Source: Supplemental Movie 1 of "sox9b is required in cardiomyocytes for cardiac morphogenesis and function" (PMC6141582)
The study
The authors use the Gal4/UAS system to express a truncated form of the transcription factor sox9b, designed to block sox9b target genes, only in heart muscle cells (cardiomyocytes) of zebrafish. They compare heart shape and pumping in these animals with controls at several stages.

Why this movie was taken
It is the control recording at 48 hours post fertilization (hpf), for comparison with an embryo of the same age expressing the truncated sox9b. The living embryo is Tg(myl7:Gal4VP16;UAS:tRFP): its cardiomyocytes make only the red fluorescent protein tRFP. The movie is brightfield (grey), so no fluorescent marker is shown. Single panel, 20x magnification. Red printed labels mark the ventricle and the atrium. There are 299 frames; no clock or scale bar is visible in the frames supplied, and the frame interval is not stated.

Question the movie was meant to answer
How do the two labelled chambers move and change in size over time in a control embryo at this stage, and how does blood move through them?

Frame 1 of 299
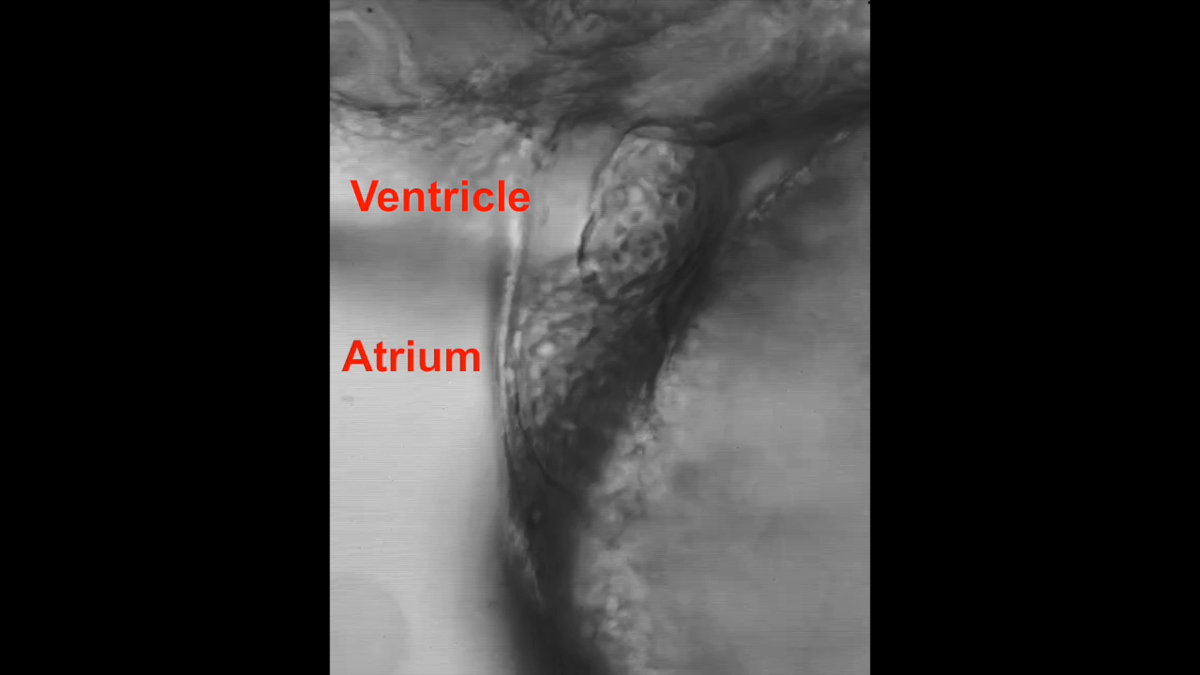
This is the heart of a living 48 hpf zebrafish embryo, a two-chamber pump between the head and the yolk. From other work, each chamber at this age has a thin muscle wall lined by endocardium, with cardiac jelly between the layers. Pacemaker cells at the venous inflow start each beat. The atrium contracts first, conduction slows at the atrioventricular canal, and the ventricle then ejects blood into the outflow tract. Mature valve leaflets are not yet present, so the narrow canal and its endocardial cushions must limit backflow.

The cardiomyocytes here make only tRFP, so their beat gives the baseline against which truncated sox9b can be judged, in chamber size, timing and blood movement.

In this frame the ventricle is a rounded oval with a sharply defined wall, and the round, cell-sized profiles across it are probably blood cells in its lumen, although wall cells seen face-on could contribute. The atrium extends from beneath it along the yolk toward the venous end, and its grainy texture suggests that it holds blood too. The chambers meet at a constriction, probably the atrioventricular canal. Both appear to contain blood, but one still cannot show whether either is filling or emptying.

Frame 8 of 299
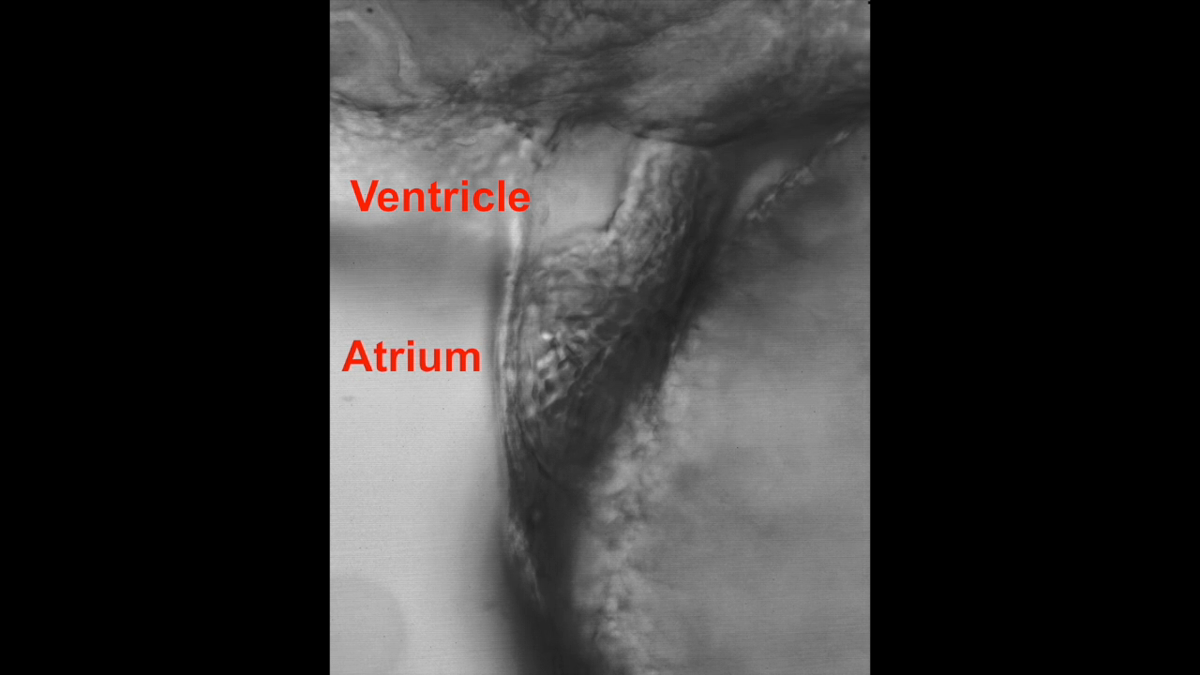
The ventricle is in systole: its cardiomyocytes shorten together and squeeze the lumen, drawing the free wall inward and turning the rounded oval into a narrower column. The narrowing is progressive, and the ventricle's atrial end is pulled toward the outflow end. The large round profiles are lost as this happens, leaving a finer, crowded texture. That supports the earlier reading that they were mostly blood cells, now probably ejected, with the compressed wall dominating the view. Their exit into the outflow tract is not traceable here.

The atrium does the opposite, extending at its ventricular end into space the ventricle gives up. Once distinct, the cell-sized profiles in its middle can be seen moving toward the canal, quickly at first and almost stopped by the end, with no reversal among them. It is probably relaxed and filling from the venous side, perhaps helped by the pull of the shortening ventricle. This reciprocal phase fits sequential activation with a delay at the canal. From other work, blood still reverses through the canal before valves form (PMC2773122); a local leak could be missed here, since individual cells cannot be followed across it.

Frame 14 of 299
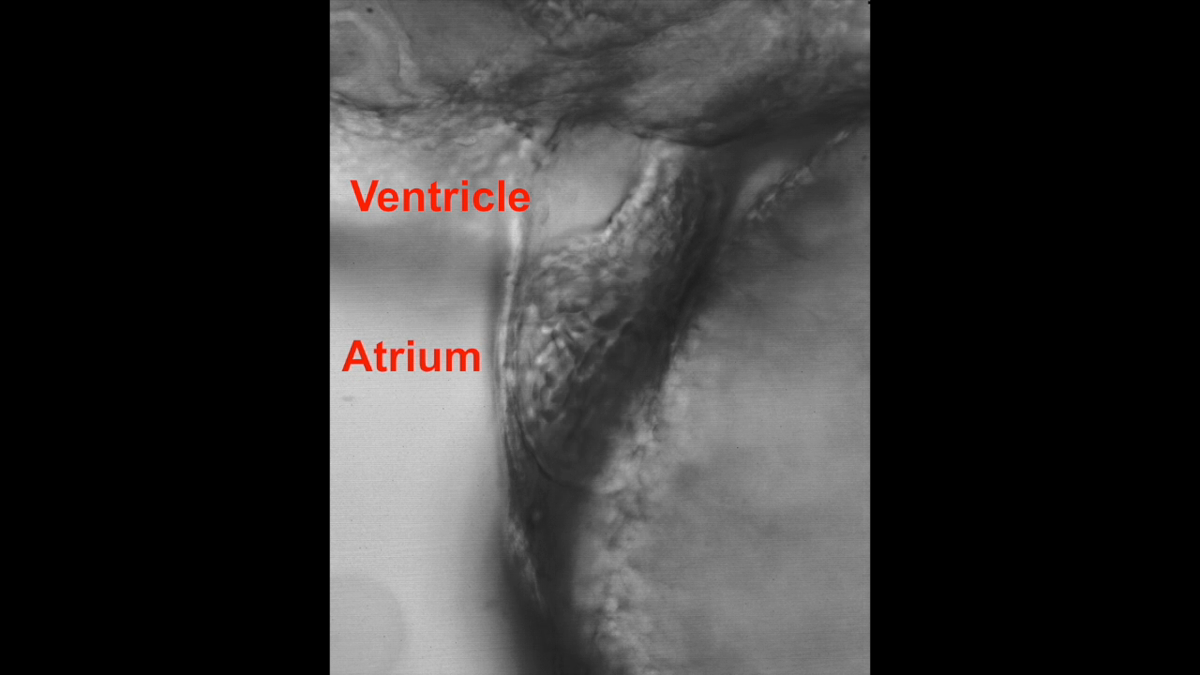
The ventricle stays contracted, near the end of systole. Its free wall draws in only slightly further, mainly toward the outflow end, so most of the shortening was already complete. Zebrafish ventricular cardiomyocytes are known to have a long action potential plateau sustained by calcium current (PMC13327776). This probably holds the wall tense while ejection tails off, and no widening is visible yet.

The atrium remains broad, and its rounded wall near the venous end becomes more distinct, consistent with late filling, although wall tilt or focus could contribute. The cell-sized profiles in its middle barely move at first, then drift together toward the canal, faster with each frame, while the wall beside the canal hardly moves. Most are therefore probably blood cells sliding past the wall rather than wall cells seen face-on. Forward drift fits a late push of venous blood or the first shortening at the venous end; backflow from the canal should drive them the other way. No clear atrial wall shortening is evident, and no cell can be followed across the canal.

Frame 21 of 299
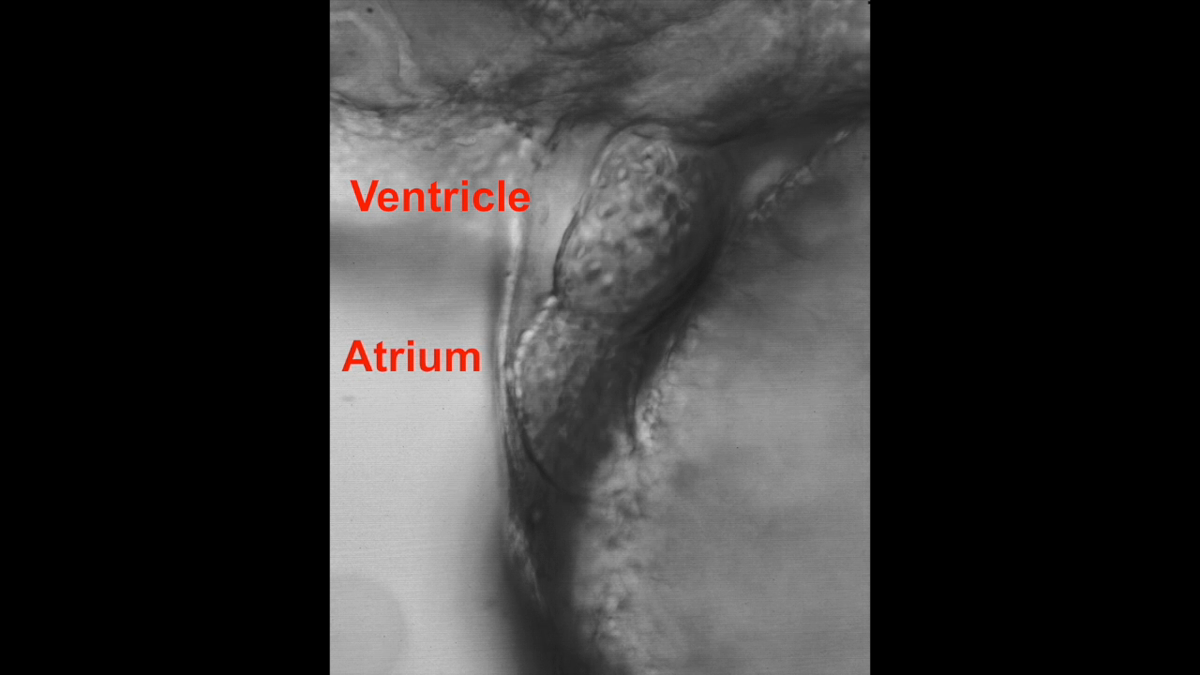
The atrium now contracts and the ventricle relaxes and fills, so blood is probably being driven forward across the canal. The ventricle widens only slightly at first, then quickly swells back to a sharply outlined oval, with little further change at the end. Meanwhile the atrium draws in along its yolk side and at its ventricular end, and its free wall becomes thicker and beaded, as expected when cardiomyocytes shorten and bunch up. The atrioventricular constriction reappears and moves back toward the atrium.

As the exchange begins, the cell-sized profiles smear along the axis of the heart, and round profiles then fill the ventricle. This strengthens the reading that many are blood cells, and suggests that atrial contraction supplies much of the filling, with ventricular recoil possibly helping. The atrium's venous-end outline barely moves, so emptying looks incomplete or uneven. Single cells cannot be followed through the canal, and some regurgitation into the veins remains possible.

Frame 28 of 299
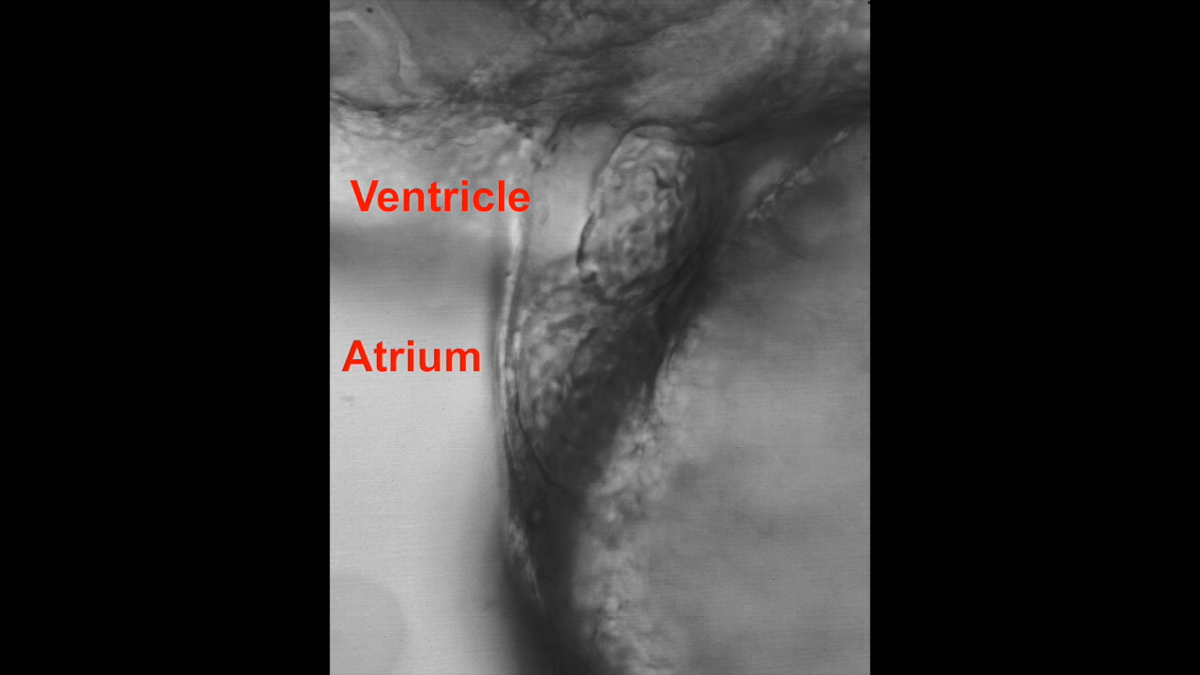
The ventricle begins its second systole of the movie, and the atrium relaxes and refills. The ventricle holds its full shape only briefly, for about two or three frames, while the atrium remains small. This short hold fits slow conduction through the atrioventricular canal, which would let the atrium empty before the ventricle fires. The ventricle then shortens progressively: its free wall moves inward, and its atrial end is drawn toward the outflow end. It is still wider than in the previous systole, so ejection is probably unfinished.

While the ventricle is still nearly full, the canal wall bunches into a thick, folded rim, probably compressed muscle and endocardial cushion narrowing the opening, and the rim then travels with the ventricle. The atrium expands toward the retreating ventricle and on its yolk side, and its cell-sized profiles blur into streaks along the heart's axis. Those that can be followed move toward the ventricle, at about the rim's speed or somewhat faster, and none is seen turning back. Venous inflow, aided by ventricular pull, is the likely source. A narrow jet of backflow within the canal could still be missed.

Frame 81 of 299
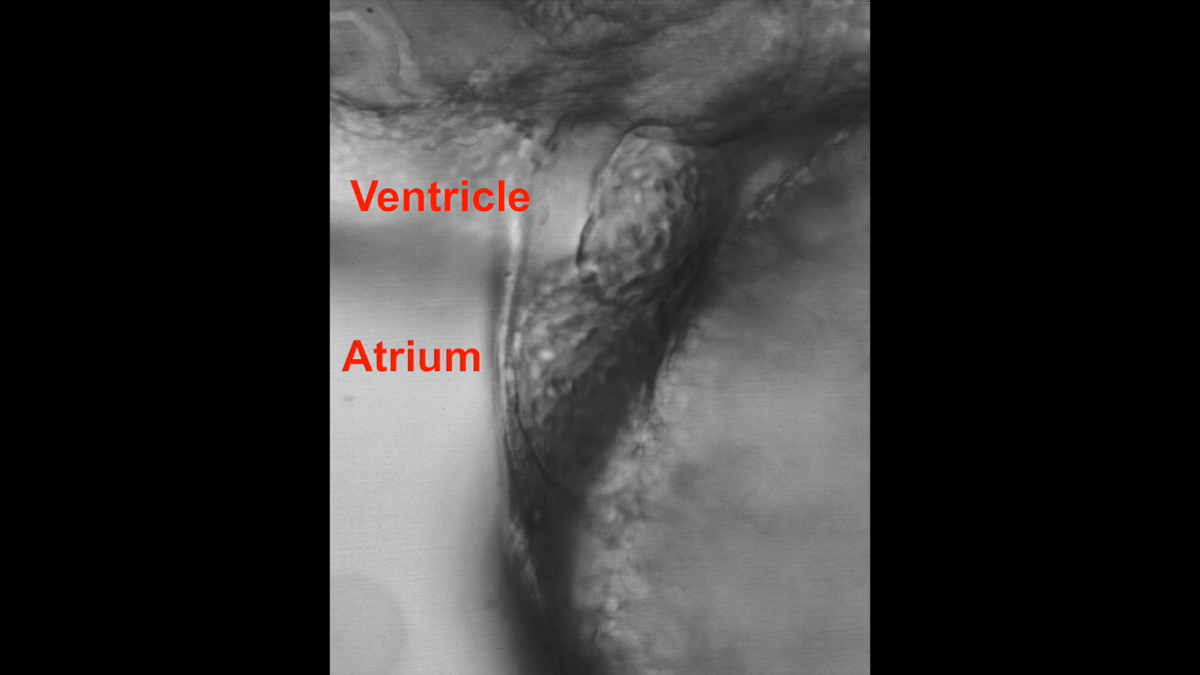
The heart repeats the same beat about every 26 to 27 frames, which points to steady pacemaking and 1:1 conduction. Two beats on, early ventricular systole returns with nearly the same chamber outlines, so chamber size and contraction strength show no clear drift. No clock is visible, so this gives a rhythm but not a heart rate.

In the latest cycle, the ventricle narrows progressively, then stays contracted for roughly a quarter of the beat, supporting the long-plateau interpretation. Meanwhile the atrial profiles, still distinct, shift little, so inflow has probably slowed. As the atrium contracts, streaks run continuously from atrium into ventricle across a wide-open canal, the strongest evidence so far for rapid atrially driven filling. The ventricle then stays full while the atrium begins to re-expand, before the next systole.

The canal wall folds into a rim again as filling ends, so this narrowing is a regular part of the cycle. Whether the rim seals fully against backflow remains unresolved.

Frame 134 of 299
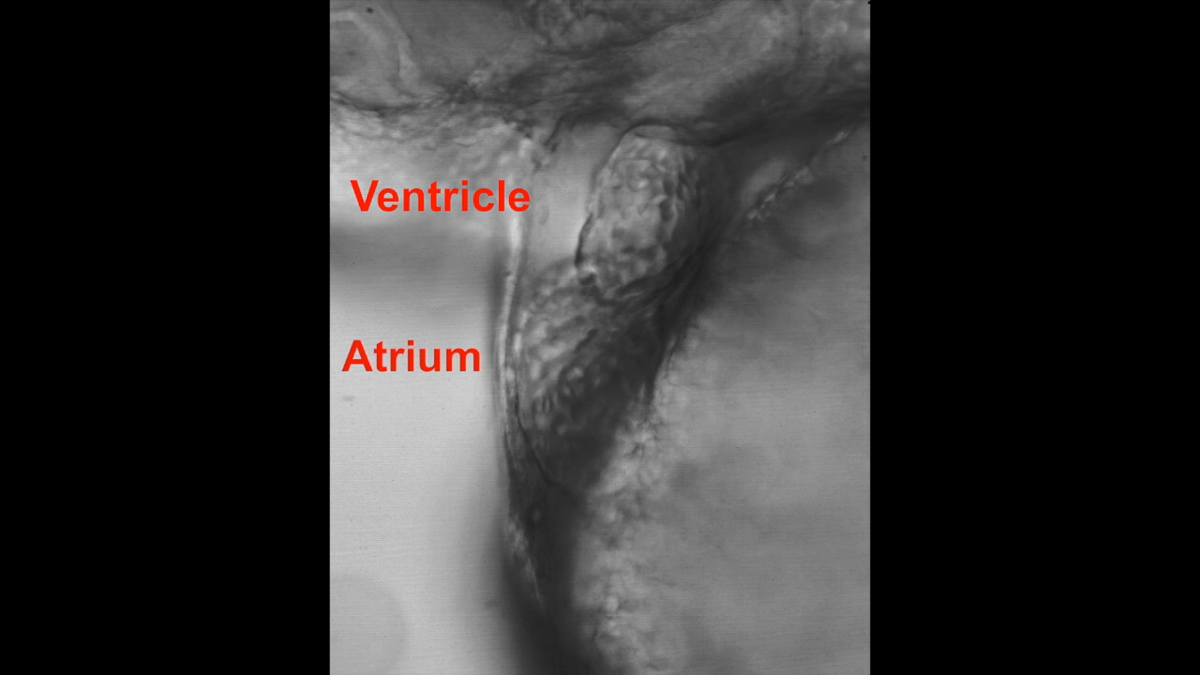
The heart keeps a steady beat: two more cycles at the same spacing of about 26 to 27 frames return both chambers to early ventricular systole with nearly the same outlines. Pacemaking, conduction and contraction strength therefore show no visible drift. The chamber walls repeat their positions, but the cell-sized profiles inside form a different pattern at each return. Wall cells should come back to roughly the same places, so this strengthens the view that many profiles are circulating blood cells, although small phase differences could contribute.

The canal rim now has a clearer timing. It folds across the atrioventricular junction while the ventricle is still full, persists into early ejection, then is lost to view by peak systole, leaving only a notch between the chambers. Its cushions are probably brought together as ejection begins, when they could limit backflow. Whether they stay closed through the long contracted phase is still unresolved, so late regurgitation remains possible.

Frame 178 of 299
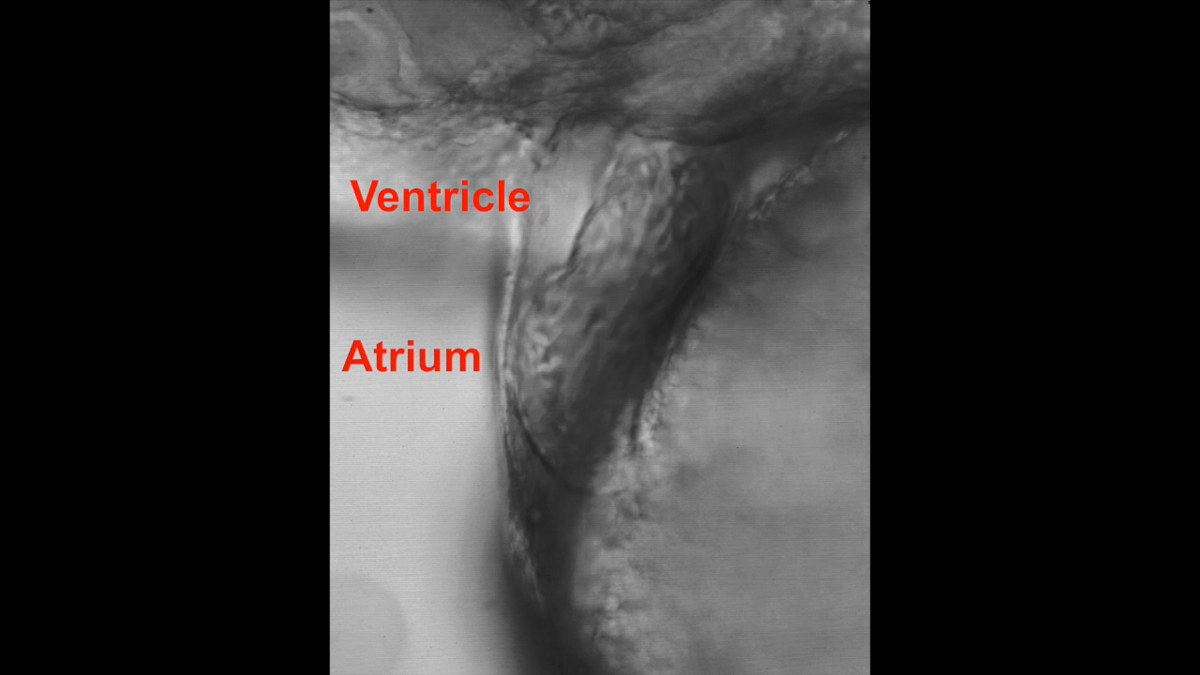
The heart is back in ventricular filling, driven by the contracting atrium, with no visible sign of fatigue or remodelling. Both early systole and filling recur at about 27-frame spacing with nearly the same chamber outlines, so the baseline of regular, alternating contraction holds.

This cycle adds detail on how the atrium empties. Its yolk-side wall near the venous end pulls in first, while its free wall is still spread out; the free wall shortens and beads shortly after. This order fits activation spreading from venous pacemaker cells toward the canal, although a single focal plane cannot exclude heart rotation. The ventricle widens mostly as this happens, and cell-sized profiles that were distinct late in systole smear along the heart's axis through an open canal. Rapid filling thus occupies only about a quarter of the beat, supporting atrial contraction as its main driver.

The canal rim folds again as filling ends, but closure during sustained systole remains unproven.

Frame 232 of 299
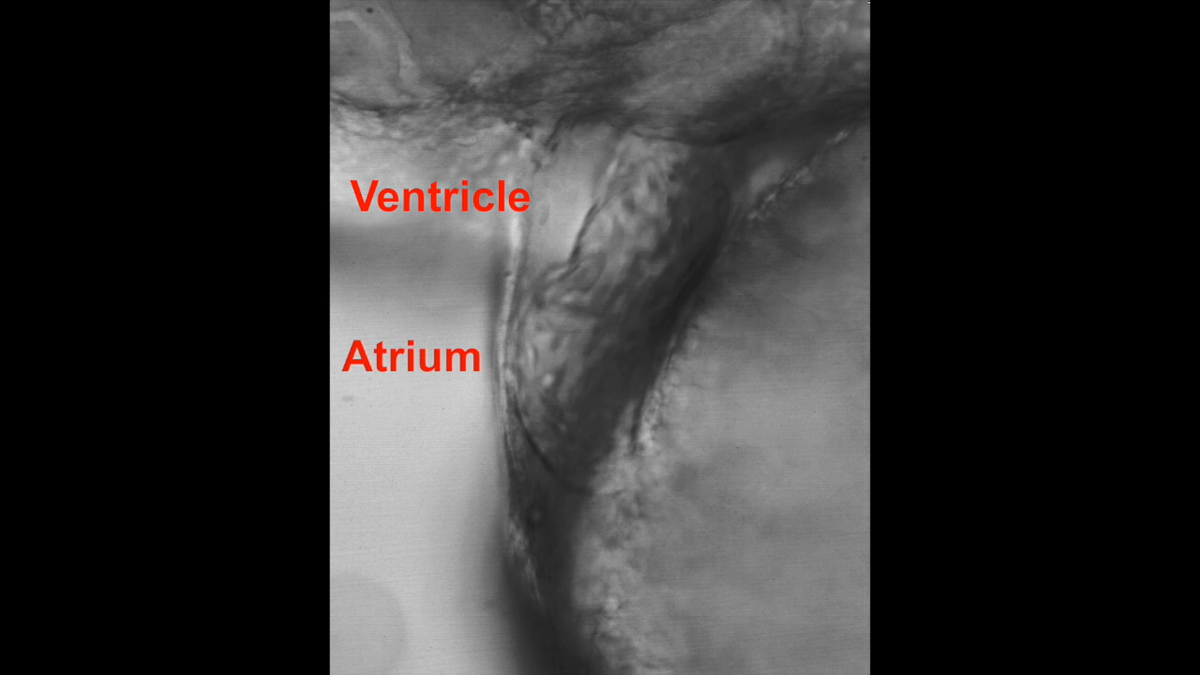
The heart holds its baseline through two more beats at about 27-frame spacing, returning each time to mid-filling with nearly the same chamber outlines. Pacemaking, 1:1 conduction and contraction strength still show no visible drift.

This cycle clarifies how filling starts. The first sign is in the atrium: while the ventricle is still narrow, the mid-atrial profiles begin to drift toward the canal and the venous end of the atrium shifts. The canal wall then starts to move back toward the atrium, and only after that, three or four frames after the venous end, does the ventricle widen. It swells rapidly as the atrium draws in and its contents streak. Activity at the venous end, either late inflow or the first atrial shortening, therefore probably starts the exchange; ventricular relaxation may join in as the canal retreats, but outlines alone cannot separate push from suction.

The central atrial profiles nearly stop only between late ejection and the first part of sustained systole. Their pattern changes from beat to beat, so most are probably blood cells, and strong backflow reaching mid-atrium is unlikely then. Weak leakage near the canal could be missed.

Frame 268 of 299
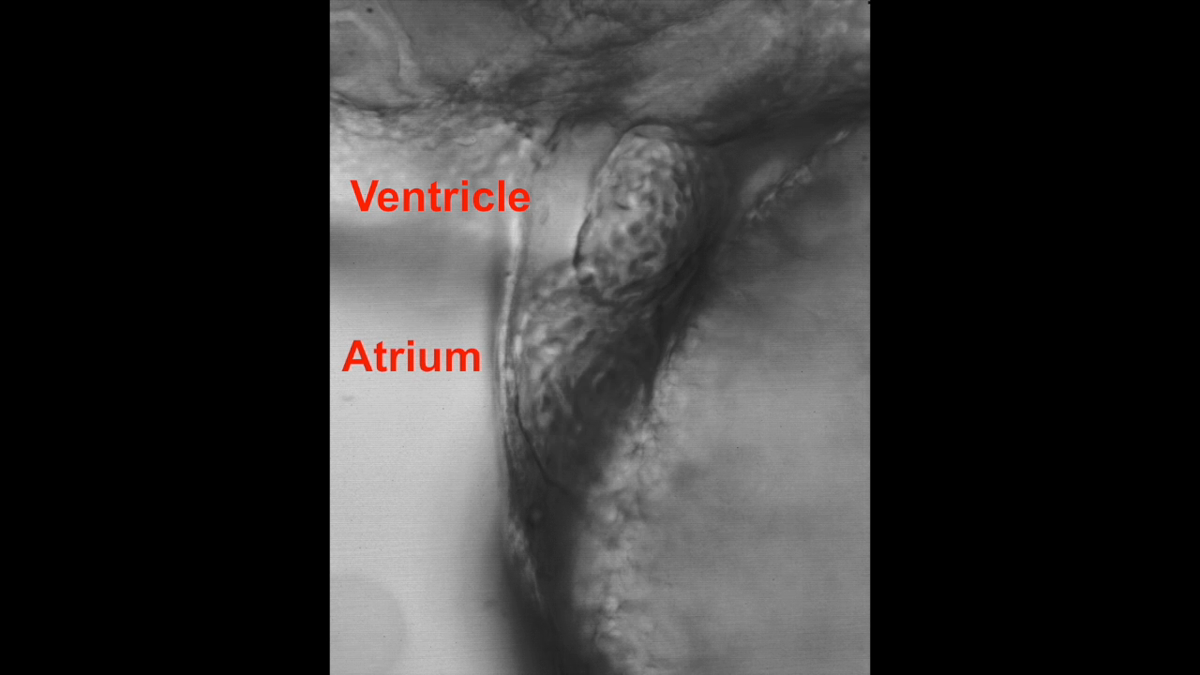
The heart is again starting ventricular systole, with chamber outlines nearly matching those one beat earlier, about 27 frames back, so its rhythm and contraction strength still show no visible drift. The round profiles inside the ventricle form a new pattern, again favouring circulating blood cells.

This cycle adds detail to how the atrium refills. When the ventricle is fullest, the atrium is small with a beaded wall and the canal is not yet folded; the rim forms over the next few frames, while the ventricle is still nearly full. The atrium then widens as the ventricle shortens and draws the rim toward the outflow end. Atrial relaxation and this pull on the canal probably work together to draw in venous blood.

Before this, in sustained systole, the mid-atrial profiles were nearly still, then drifted together toward the canal, with some swirling, before the ventricle visibly widened. The wall near the canal moved little then, so these are probably blood cells carried forward by late inflow or the first atrial shortening. Leakage from the ventricle is a poor explanation, because it should push them away from the canal.

